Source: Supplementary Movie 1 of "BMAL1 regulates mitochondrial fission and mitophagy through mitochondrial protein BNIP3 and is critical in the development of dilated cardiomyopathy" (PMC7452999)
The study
The authors knock out the core circadian clock gene BMAL1 in H7 human embryonic stem cells, differentiate these and unedited cells into cardiomyocytes, and compare their structure, contraction, calcium handling and mitochondria. They also study Bmal1 knockout mice.

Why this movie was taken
It is the wild-type control for the basic description of the differentiated cells, filmed at day 35 after the start of differentiation. It is a single panel of cultured cells in what looks like transmitted light; no fluorescent marker or drug is mentioned for it. Colours in the image do not report any marker. The file has 223 frames of 640 by 480 pixels; no clock or scale bar is visible, and the frame interval and scale are not given.

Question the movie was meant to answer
Do these cells show contractile movement without stimulation, and if so, how often and how regularly?

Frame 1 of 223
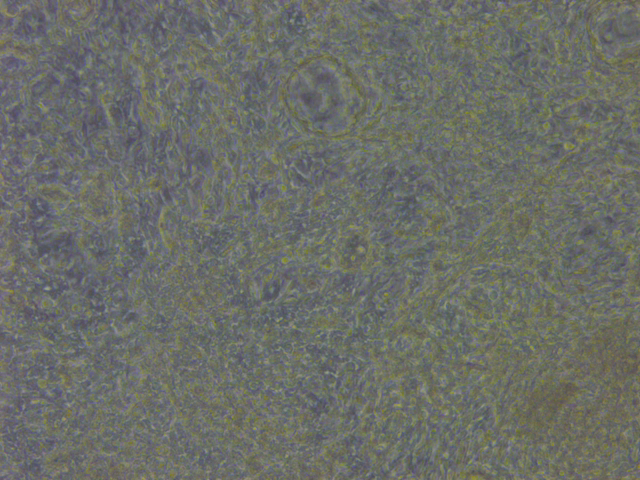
The culture is a dense, confluent sheet of cells differentiated from human embryonic stem cells, probably the unedited BMAL1-positive control, at day 35 of cardiac differentiation. Contrast comes only from how cells and their borders refract light, so sarcomeres cannot be resolved and cardiomyocytes cannot be told from any stromal cells among them. Cells are packed too tightly, probably in layers, for most outlines to be followed. In places they line up in long, curving bundles, an arrangement that would let shortening add up along one axis. A rounded, sharply walled structure enclosing darker, curved material is probably a cyst or a fold in the sheet, and could serve as a passive marker of tissue movement.

In stem-cell-derived cardiomyocytes generally, weak inward-rectifier current, pacemaker current and calcium cycling let the membrane depolarise unprompted. L-type channels then admit calcium, ryanodine receptors release more, and troponin frees actin for myosin. SERCA and the sodium-calcium exchanger remove calcium, allowing relaxation, while gap junctions spread excitation and mitochondria supply ATP.

The movie tests whether this sheet beats by itself, and how regularly. One frame shows an intact, continuous layer but cannot reveal whether it is resting or contracting; that needs repeated displacement and recoil.

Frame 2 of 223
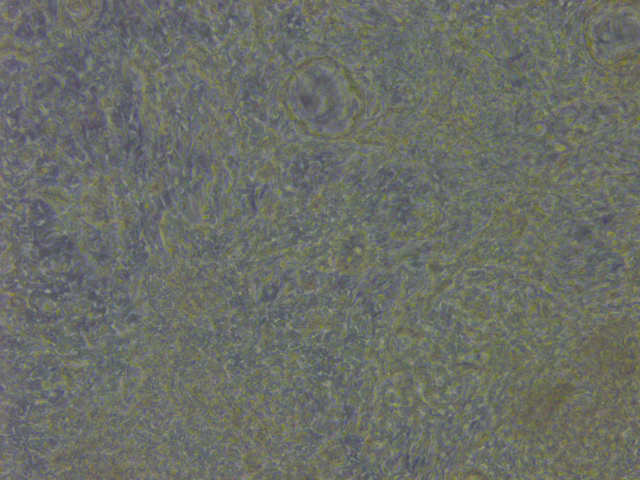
Part of the sheet is shortening, and this is the first sign of contractile movement. Within one frame interval, cells on the right are pulled toward the middle of the culture. The bright cell moves farthest, the second rounded structure near the right edge almost as far, and the compact cluster near the centre about three-quarters as far. Cells on the left shift only slightly, and toward the centre. The whole cyst-like structure moves, its right wall a little more than its left. The two halves are therefore converging, most strongly in the tissue between the left side and the central cluster; a stage shift would carry everything equally.

Probably, calcium-activated myosin is shortening cardiomyocytes in that left-central zone, and cell junctions and matrix drag the right side along. Cells that move most need not be the ones generating force: relaxation of tissue beyond the field could also let the right side slide inward. The change is too quick for migration or growth, if filming was near video rate. Without recoil and repetition, neither a complete beat nor a rhythm is established.

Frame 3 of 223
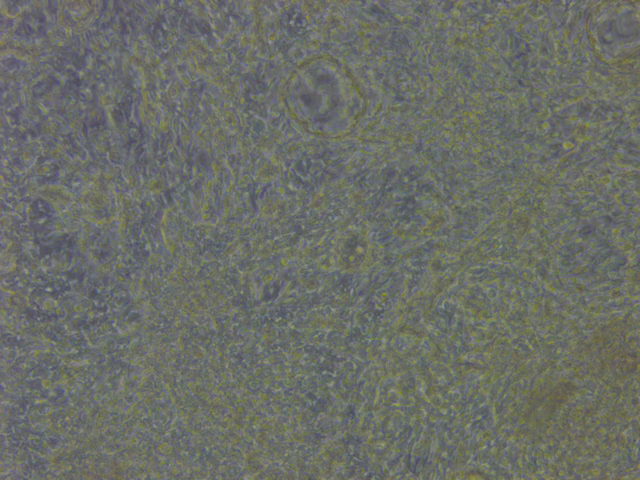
The right side of the sheet is now recoiling, which probably marks cardiomyocyte relaxation there. The bright cell returns almost all the way and the second rounded structure most of the way, the cyst-like structure widens slightly as its right wall goes back farther than its left, and the central cluster has undone a little over half of its inward shift. Cells farther left do not recoil: they creep a little farther inward, so they and the central cluster remain closer together than at frame 1.

This reversal argues against drift, migration or growth and supports a contractile cycle. Probably, SERCA and the sodium-calcium exchanger are lowering cytosolic calcium, cross-bridges are detaching, and stretched matrix and neighbours are pulling the right side back, while tissue left of centre is still partly shortened. An outward pull by cells beyond the right edge remains possible.

Single stem-cell-derived cardiomyocytes filmed elsewhere took roughly 0.2–0.4 s to shorten and 0.2–0.6 s to relax (PMC3984432), so reversal after one frame makes my near-video-rate assumption doubtful. One reversal does not establish a rhythm.

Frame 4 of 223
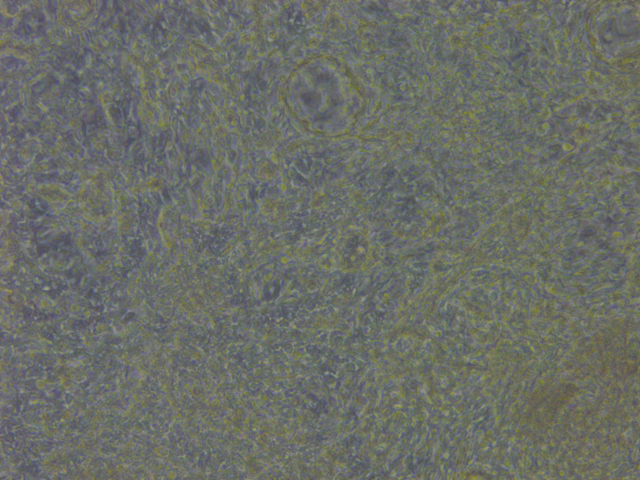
The left-central tissue is now lengthening again, so relaxation has spread from the right side to the left. Small rounded cells and the dark elongated cell on the left slide outward, reversing the small inward creep they made over the two previous frames and ending slightly beyond their starting places. Cells lower down move farther than the long curved fold above them. The central cluster finishes its own recoil in the opposite direction, so the gap between it and the left side widens, while the cyst and the second rounded structure shift only slightly. These opposing displacements are tissue strain rather than stage movement.

Probably, cardiomyocytes left of centre are now relaxing and both of their neighbours slide back. Some outward pull from cells at or beyond the left edge could add to this, but the left-edge tissue shows no crowding yet. Later relaxation on the left than on the right could reflect conduction delay, regional differences in how long cells stay contracted, or sparse sampling. This movement completes a first return and should not be counted as a second beat.

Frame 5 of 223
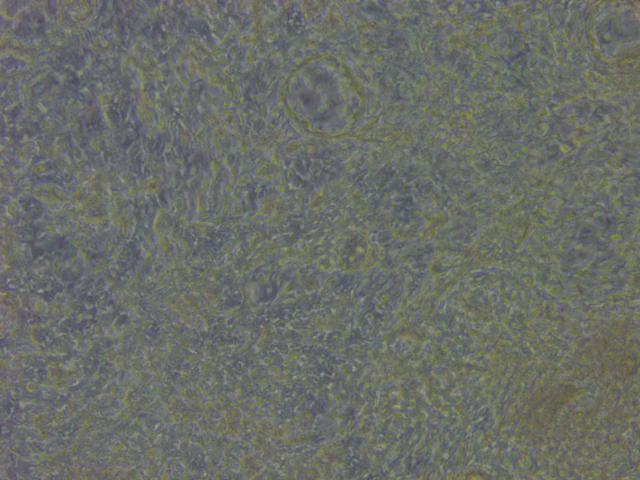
A new contraction is beginning at the left edge. The dark elongated cell and the small rounded cells around it take an outward and slightly downward step about twice as large as the one before, and the curved fold above follows about half as far. Tissue at the lower left edge crowds together, while the tissue between the moving cells and the central cluster lengthens. The ring-like structure in the upper left corner hardly moves. On the right, the bright cell and the second rounded structure have just begun to move inward, by much less than the left cells.

Probably, cardiomyocytes at the lower left edge, and perhaps beyond it, are shortening, with calcium-activated cross-bridges pulling through junctions and matrix on neighbours that are not yet contracting. Local crowding favours this over simple relaxation nearer the centre, which could explain the previous, slower slide. The right side is moving only a little as yet, so the regions deform at different times, but this does not reveal whether one excites the other. Without recoil here, this is not yet a complete second cycle.

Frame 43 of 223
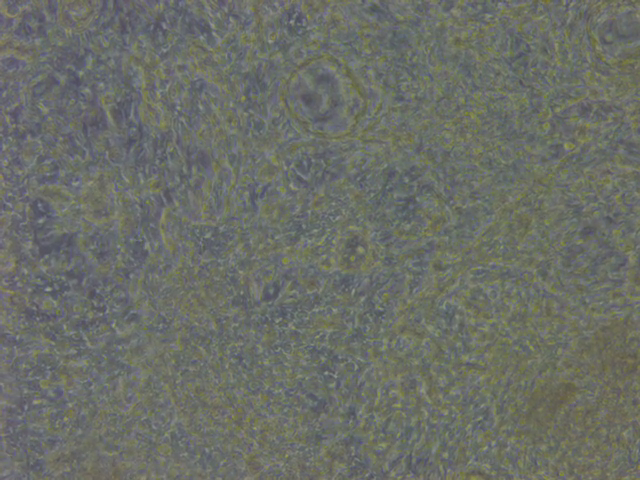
The sheet is still contracting rhythmically, and each beat now shows a full out-and-back excursion on the left. In the cycle ending here, cells there slide outward over two intervals, then snap inward in one; the dark elongated cell and the curved fold now lie nearer the middle than at frame 5. The bright cell on the right is pulled inward mainly as the left nears its outward limit, is still partly inward as the left returns, and has since sprung back. The central cluster travels inward with the right side and returns, so the displacement from frame 5 reflects a different phase of the beat, not migration or remodelling.

Repeated deformation without any reported stimulus fits spontaneous, calcium-driven shortening followed by calcium removal and recoil. Tissue between the left side and the centre crowds together as the left snaps back, so that return is probably drawn by active shortening there rather than by passive recoil alone. The regional offset persists, perhaps through conduction delay or mechanical pulling between groups. Motion spanning only a few frames leaves rate and regularity uncertain.

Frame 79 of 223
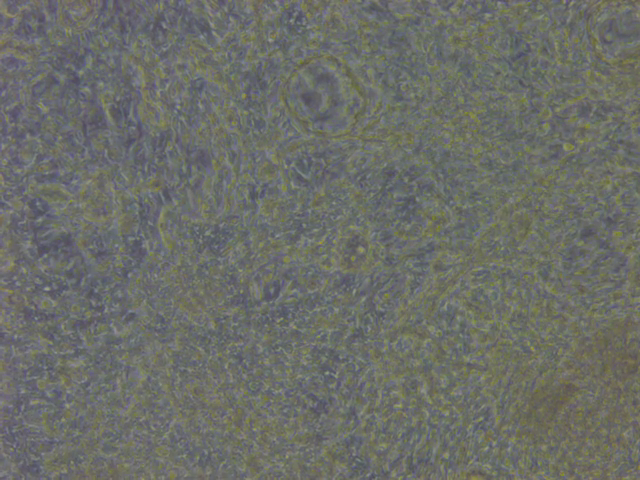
The sheet is still beating without any sign of rundown. Since frame 43 the left cells have reached an outward limit nine times, three to five frames apart. Through the latest cycle the dark elongated cell slides slowly outward, takes a large outward step, returns most of the way within one interval, settles farthest inward, and then starts outward again. The bright cell on the right begins moving inward as the left nears its outward limit, reaches its own limit as the left returns, and then springs back. The central cluster moves inward with it; between beats all landmarks regain their places, so repeated loading has caused no lasting stretch or tear.

The large outward step comes with crowding at the lower left edge, which favours cells shortening there. During the left return the crowding moves to the tissue between left and centre, and the two sides lie closest together, which favours shortening of that tissue next. The slow outward drift before each step fits its relaxation. A preserved offset suggests that the regions are coupled, electrically or mechanically.

A cycle lasts roughly four frames. At video rate that would be implausibly fast for these cells, so the movie was probably sampled sparsely or sped up; beat-to-beat regularity remains unresolved.

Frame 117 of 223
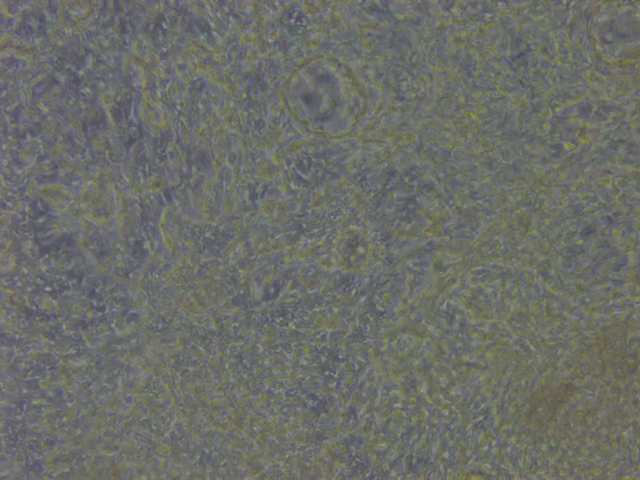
The sheet keeps beating, with no visible loss of excursion or resting structure since frame 79. In the latest cycle the dark elongated cell and the curved fold slide outward in one interval and are still displaced in the next. They then swing to their farthest inward position and begin to drift outward again. The bright cell on the right is pulled inward as the left starts back. Landmarks on both sides and the central cluster regain their earlier places, so junctions and matrix are carrying repeated load without lasting strain. Calcium release and removal are probably still keeping pace, though neither is visible.

The right has largely recoiled by the time the left is farthest inward, but tissue between the left and the centre is still crowded then. Shortening there, outlasting that on the right, explains this better than passive recoil.

The apparent rhythm was uneven on the way: outward limits fell at frames 104, 107 and 110, only three frames apart, before a gap of four. Between frames 107 and 108 the left jumped from its outward limit to its inward side and the right's pull was not caught. Either a beat came early and ran fast, or time was lost between frames; the second seems likelier.

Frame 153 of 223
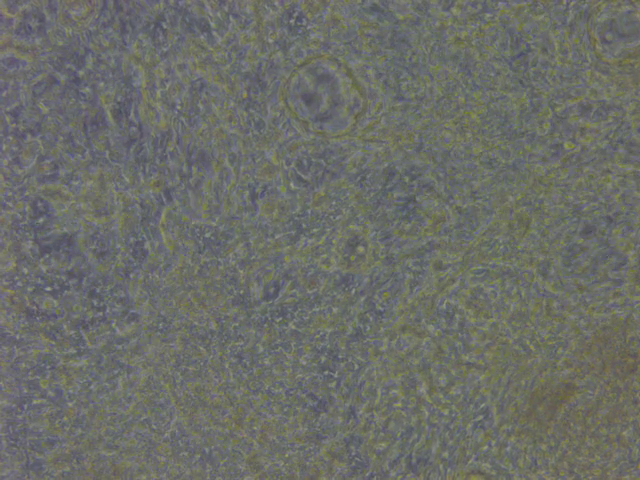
The sheet is still beating with the same regional pattern, and the tissue shows no lasting shift since frame 117. In the latest cycle, the curved fold on the left slides outward and starts back before the bright cell on the right reaches its inward limit. That cell creeps inward over about two intervals, takes a larger step in the third, then springs fully back in one. The cyst and central cluster make smaller movements with the right side and return with it, so junctions and matrix are still carrying load across the middle and giving it back elastically. Crowding again appears first at the lower left edge and then between left and centre, repeating the order of shortening.

The asymmetry on the right could bear on which phase is active. Cardiomyocytes usually shorten faster than they relax, so the abrupt outward return could be a pull from cells beyond the right edge, rather than the relaxation I favoured at frame 3. Sparse sampling could equally create it. The repeated pattern favours a stable rhythm, probably with calcium cycling keeping pace, but missed beats between samples cannot be excluded.

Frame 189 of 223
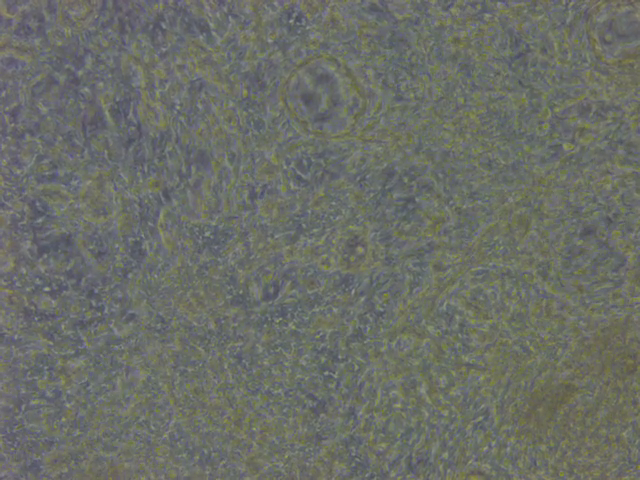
The sheet is still beating with the same left-then-right order, and its resting structure has not changed since frame 153. The cyst, central cluster and fold keep their shape and spacing, with no gap or lasting stretch, so junctions and matrix are still bearing repeated load.

In the latest cycle, the cells around the fold reach their outward limit first. The bright cell on the right then makes most of its inward movement in one interval while the left side is returning, and it has largely recoiled as the left settles farthest inward. This inward step is abrupt, and the return is spread over two intervals, the reverse of the asymmetry I used at frame 153 to suggest an active pull from beyond the right edge. That argument is therefore weak: the apparent speed of each phase probably depends on when the beat is sampled. Fast shortening toward the middle, followed by slower calcium removal and relaxation, fits at least as well. Sustained beating implies adequate ATP and calcium cycling, but neither was measured here.

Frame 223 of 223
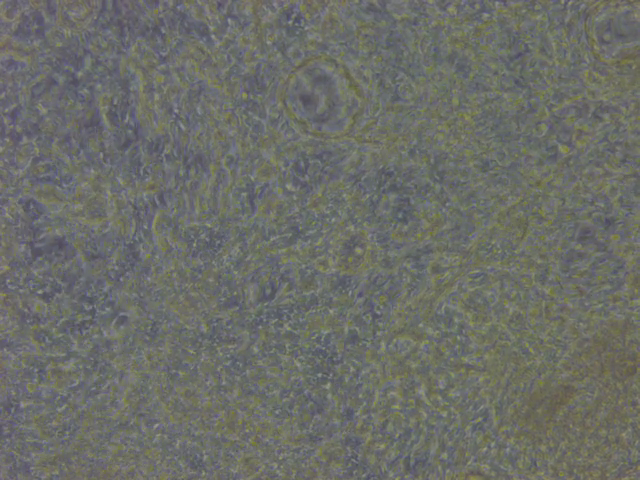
The sheet is still beating when the movie ends, and the last frame catches it early in a new contraction. Cells on the left reach their farthest inward position three intervals before the end, drift outward over two, then step sharply outward in the last. In that step tissue at the lower left edge crowds together. The central cluster, the bright cell and the right wall of the cyst all begin moving the same way by much smaller amounts, the cluster more than the bright cell. The difference from frame 189 is therefore mainly beat phase, not remodelling.

The movement fades with distance from the left edge, which suggests that the contraction starts there: probably, cardiomyocytes at the lower left edge are shortening after calcium release and drawing their neighbours outward, and cells farther in are not yet contracting. The slow drift before it, as left-central tissue lengthens, fits the end of relaxation. Whether this region also leads electrically cannot be told from movement.

The movie thus shows repeated contraction without reported stimulation, about every four frames from start to end. Without a frame interval, beats per minute and fine regularity stay unknown.

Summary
A confluent sheet of day-35 stem-cell-derived cells, probably wild type, beats throughout the movie. Cells on the right are pulled inward at frame 2 and recoil at frame 3; those on the left slide back outward at frame 4 and are then pulled sharply outward at frame 5 as a new beat starts. The same cycle recurs to frame 223, with excursions undiminished. Each beat has an order: tissue at the lower left edge crowds together first and draws the left side outward; then tissue between left and centre crowds, the left side snaps back and the right side is drawn inward; then both lengthen more slowly. The middle moves too: the central cluster follows the right side in every beat. Between beats landmarks regain their places.

The likely engine, known from other work, is spontaneous depolarisation, calcium entry and release, and myosin-driven shortening, followed by calcium removal and recoil. None of these steps is visible here.

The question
The movie answers partly. It clearly shows contractile movement, and no stimulation is reported. Displacement tracking gives about 56 cycles in 223 frames, 3.9 frames each on average. Successive outward limits of the left side are mostly four frames apart (38 of 54 intervals), and nearly all the rest are three or five.

There is no pause: the sheet is moving between every pair of frames. The rhythm is therefore steady at this coarse level. Fine regularity is unresolved, because four samples per cycle turn small timing errors into apparent interval changes, and around frames 107–110 the phase jumps by about half a cycle. Beats per minute cannot be given without a frame interval. The companion knockout movie shows 18 large contractions 18 to 74 frames apart with long pauses, clearly less regular. The two files may not share a frame interval, so their rates cannot be compared, and one field of each cannot establish BMAL1's effect.

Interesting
1. The left side reaches its outward limit before the right reaches its inward limit, or in the same frame, in all but one unmatched beat of 55; the mean lead is about a fifth of a cycle. I am confident of the order, but not of its cause. In another stem-cell-derived cardiomyocyte sheet, excitation travelled at about 0.2 m/s when paced, while spontaneous contraction began at several sites (PMC7511828). Conduction at that speed would cross a field of a millimetre or so in several milliseconds, so mechanical interaction or regional differences in contraction are at least as likely. Fast voltage or calcium imaging with motion tracking, with and without gap-junction block, would test it.

2. The ring-like structure in the upper left corner moves least, and the central cyst little, while neighbours deform. They may be stiffer or non-cardiomyocyte islands, or may simply lie where opposing pulls balance. Low confidence. Staining for troponin T, vimentin and epithelial markers in the same field, plus traction or stiffness mapping, would distinguish these.

3. The beat occasionally jumps ahead by up to half a cycle, near frames 80, 108, 185 and 213, and then falls back to the same long-run rhythm within a few beats. Uneven frame timing is the likelier cause, because a premature beat would often reset the rhythm, but real variation in interval is possible. Low confidence that it is biological. High-frame-rate filming with calcium recording would decide.

